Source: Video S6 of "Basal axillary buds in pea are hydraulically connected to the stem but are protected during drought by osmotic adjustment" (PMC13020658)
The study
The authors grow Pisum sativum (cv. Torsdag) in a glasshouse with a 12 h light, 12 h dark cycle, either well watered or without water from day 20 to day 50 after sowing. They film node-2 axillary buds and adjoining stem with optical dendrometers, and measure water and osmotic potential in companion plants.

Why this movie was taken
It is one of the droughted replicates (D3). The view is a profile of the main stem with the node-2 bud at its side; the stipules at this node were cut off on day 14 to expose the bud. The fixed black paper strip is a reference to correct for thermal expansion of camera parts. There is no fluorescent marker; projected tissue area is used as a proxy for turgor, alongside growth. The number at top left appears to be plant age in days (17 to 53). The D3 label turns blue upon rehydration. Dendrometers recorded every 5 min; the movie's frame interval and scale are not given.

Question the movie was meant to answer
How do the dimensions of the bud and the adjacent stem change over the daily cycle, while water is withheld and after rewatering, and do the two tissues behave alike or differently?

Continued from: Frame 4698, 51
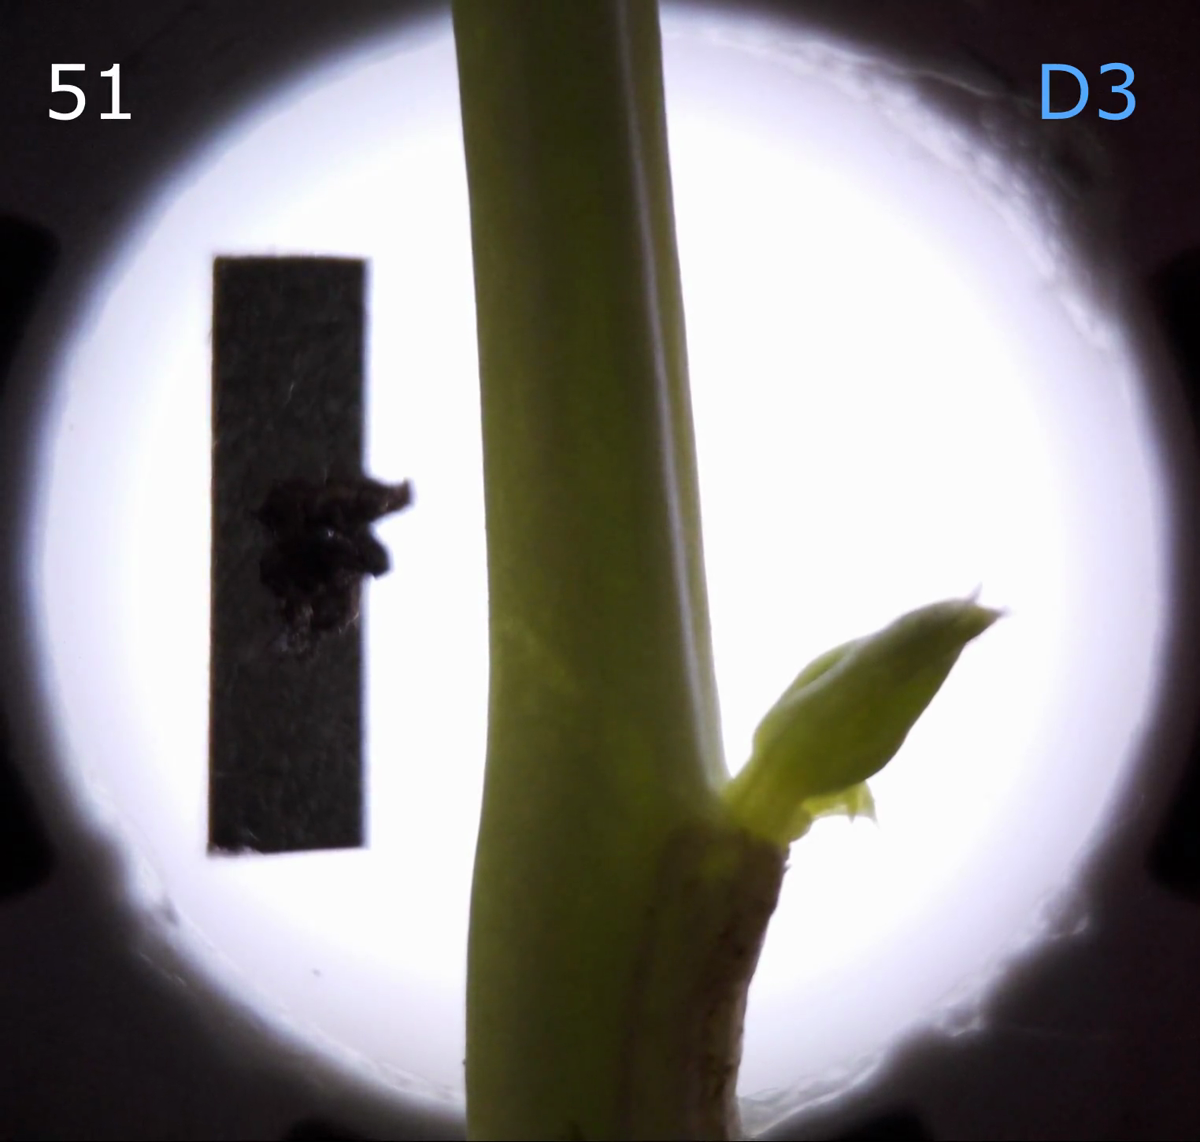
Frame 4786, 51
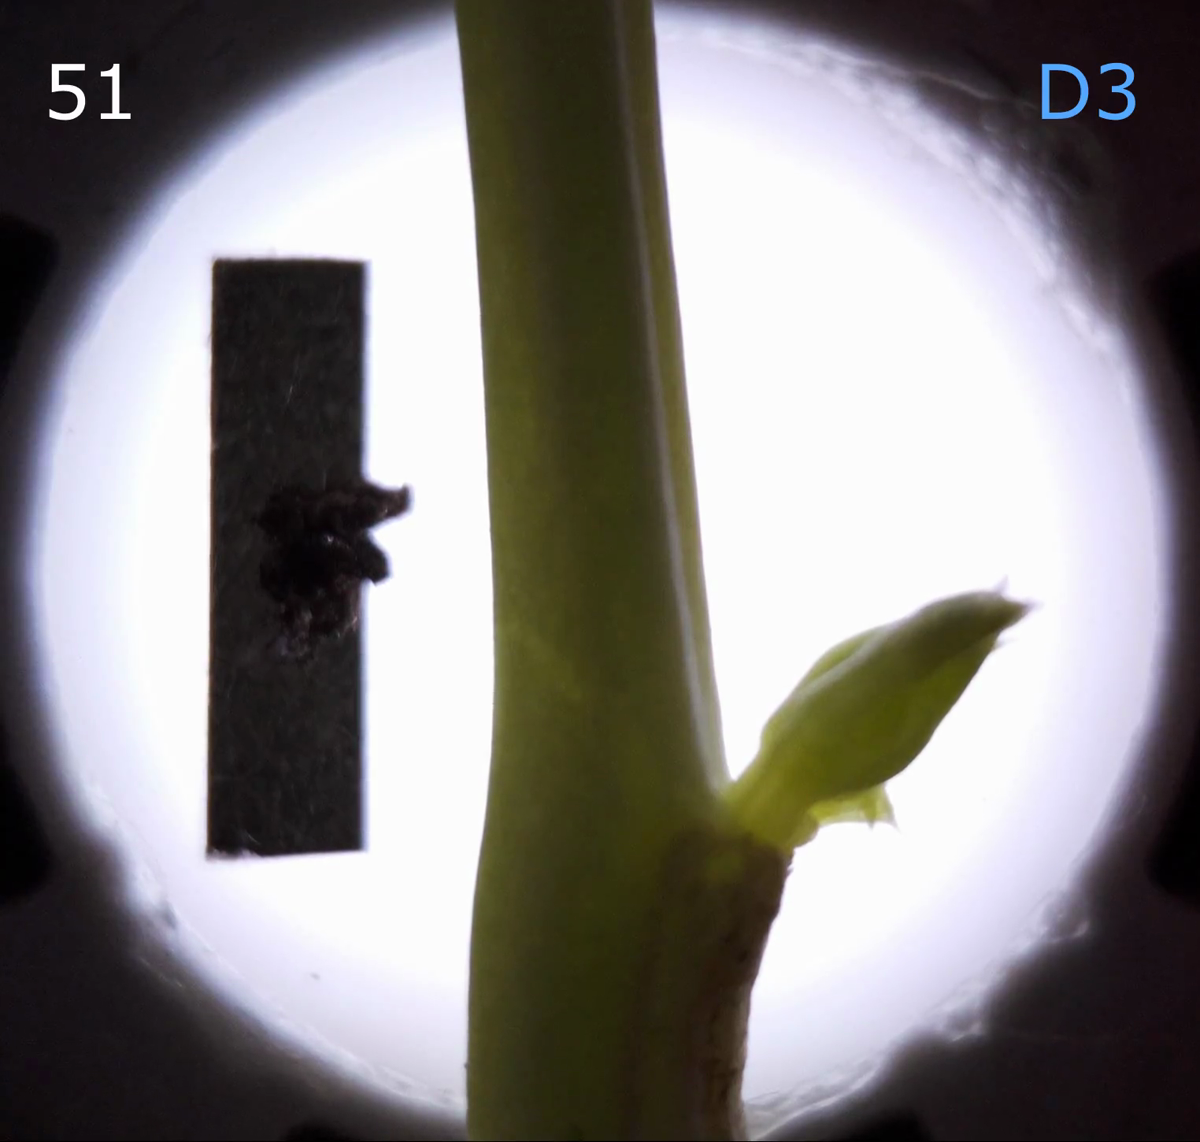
The bud keeps enlarging while the stem above it gives up water, so its gain now looks more like growth than simple recharge. Within day 51 the bud lengthens by nearly another 9% and its profile grows by about a fifth, at first slowly and then fastest around midday, with its small basal leaf carried outward. The base moves much less than the tip, and the reference strip drifts slightly down while the tip rises, so neither node displacement nor camera motion accounts for the gain. Over the same interval the stem above the node narrows by roughly 3-5% and by about 2.5% at the node, while the stem below the node stays as wide as it was after rewatering.

Resumed transpiration is probably drawing water from living cells of the upper stem, although slight twisting could contribute. The bud expands through the presumably lit hours when the stem shrinks, so it can still gain water, probably because its solutes keep its water potential below that of its supply and wall loosening lets turgor stretch its young cells. This opposite behaviour fits differing growth capacity and does not require hydraulic isolation. Retention through the next daily cycle would make irreversible growth more certain.

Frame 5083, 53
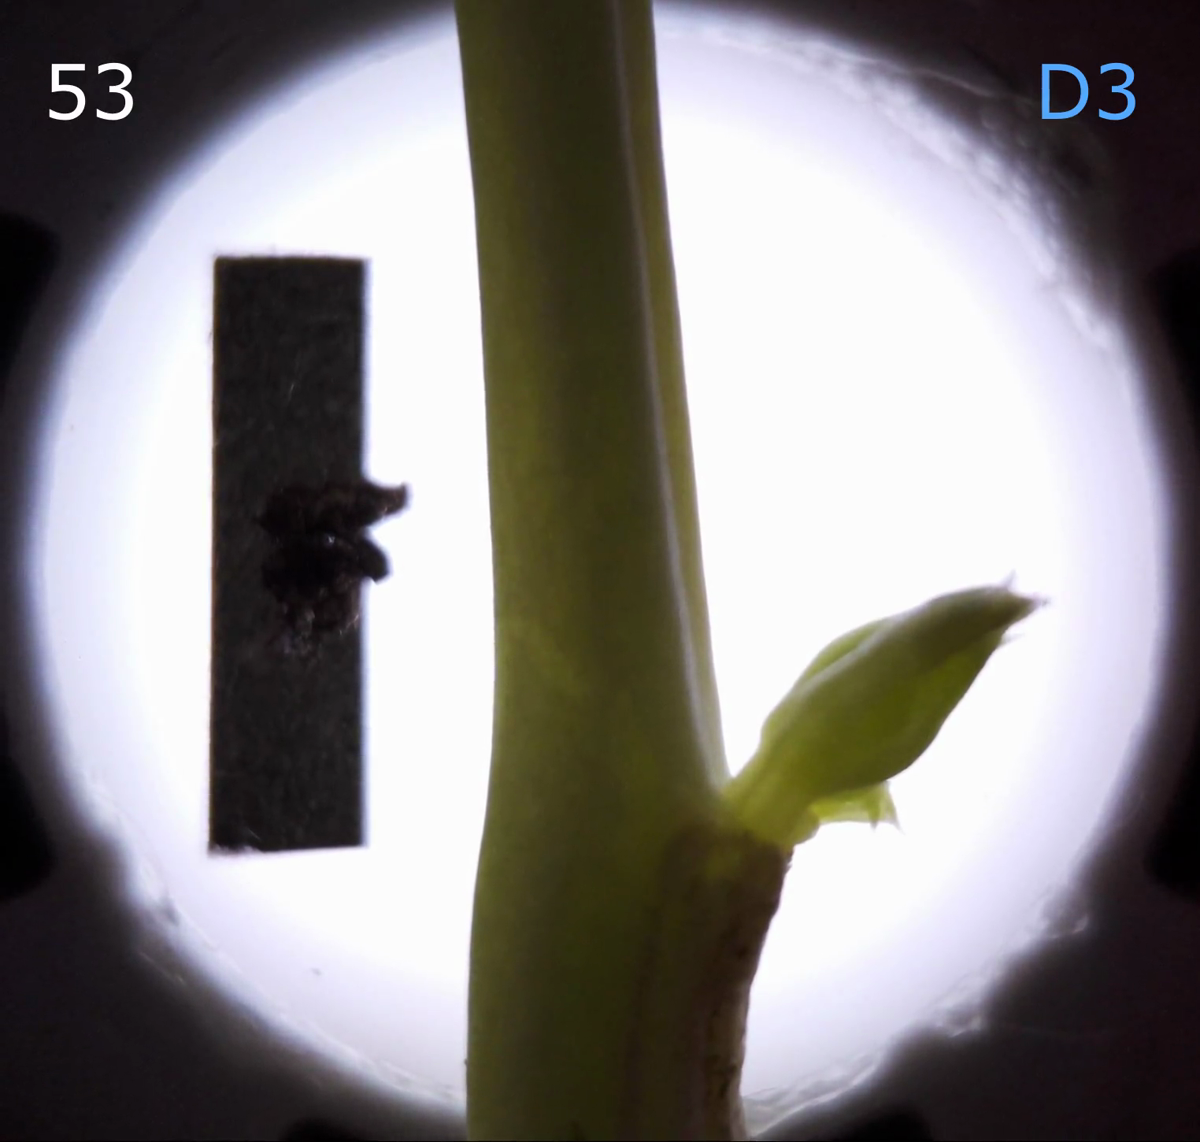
The bud keeps the size it gained after rewatering and adds a little more between days 51 and 53, so irreversible growth is now a better explanation than reversible swelling. It becomes about 2-3% longer and 4% fatter, most of it by the start of day 53, which suggests that the young enclosed leaves are filling out as well as extending. On day 53 its profile dips by about 1% through the presumably lit half-day and recovers by the evening, so expansion has nearly stopped, perhaps because daytime tension again lowers turgor toward the wall-yield threshold.

The stem holds its new state from day to day: its upper part stays narrow, the stem below the node stays swollen, and no furrow returns. Above the node it again narrows by about 1-2% by day and refills at night, in phase with the bud. Water uptake therefore probably replaces each day's transpiration, and the two organs once more share the daily swing. Over these days they differ mainly in that the bud's young walls have yielded while the mature stem's volume has settled. Whether the bud is committed to branching remains open, since its leaves are still closed.

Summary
The pea bud and stem draw water from the same vascular supply and shrink and refill together each day, but they grow at different times. The bud gained about 5% in length on day 17, then stayed arrested until day 34. Over those weeks the stem thickened slowly, by nearly 9%, until about day 32, well after watering stopped.

The bud then grew, mainly between late day 34 and day 40 and fastest on days 37-38, becoming a fifth longer and half as large again in profile. The stem had lost less than 1% of its night-time width by day 40; its main decline came afterwards, with deepening daily swings, and by day 49 it had furrowed. From day 41 the bud sagged while keeping its girth.

Rewatering on day 50 swelled the stem within about six hours and lifted the bud. The bud kept enlarging through day 51, and by day 53 was about a quarter longer and two-thirds larger in profile than on day 44. Much of this gain is probably growth.

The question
The movie answers this largely. Over the day the tissues behave alike: both are smaller through a 12-hour half-day, taken to be the light period, and larger at night, in phase to within about an hour and a half, the limit of the frames sampled. The stem's daily loss is about 0.5-1% while soil is wet, 2-4% on days 40-44, and 1-1.7% late in drought. The bud's is about 1%, then 2%, then smaller. The reference strip looks slightly wider when the plant is narrower, so this is not camera drift. In a well-watered companion (W5) the stem kept widening and showed almost no daily shrinkage, so the deepening swing belongs to drought. Two other droughted plants (D1, D4) showed the same rise, deepening swings and fast swelling on rewatering.

Over days the tissues differ: the bud grew while the stem had stopped, and after rewatering it grew while the upper stem narrowed. Shared daily swings argue against hydraulic isolation; differing wall yielding and growth control are the simpler explanation.

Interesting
1. The bud's growth burst began two weeks into drought and lasted about five days, with gains mostly from afternoon into night. Drought need not be the trigger, because buds of well-watered plants also grew, W5 around days 42-43 and W3 earlier. In pea, node-2 buds can be released by decapitation before auxin falls nearby, in step with sugar (PMC10231355), so a slowing apex is a candidate. The burst is clear; the cause is a guess. Test by filming the apex, measuring bud sugars and *BRC1* expression, and applying auxin to decapitated droughted plants.

2. The bud sagged by about five degrees over some eight days, dipping further each day, then lifted within hours of rewatering. Its basal stalk may act as a turgor-supported hinge, losing stiffness while the bud body keeps its volume. Confidence is moderate, since added weight could contribute. Test by separating angle from area and measuring turgor in stalk and leaf cells.

3. The upper stem refilled, then narrowed below its droughted width by day 53, although the stem below the node stayed swollen. The droughted plant D4 did much the same. Renewed transpiration, xylem embolism or damaged pith could limit refilling; twisting could mimic narrowing. Confidence in the cause is low. Test with two-angle imaging, xylem microCT and sections.

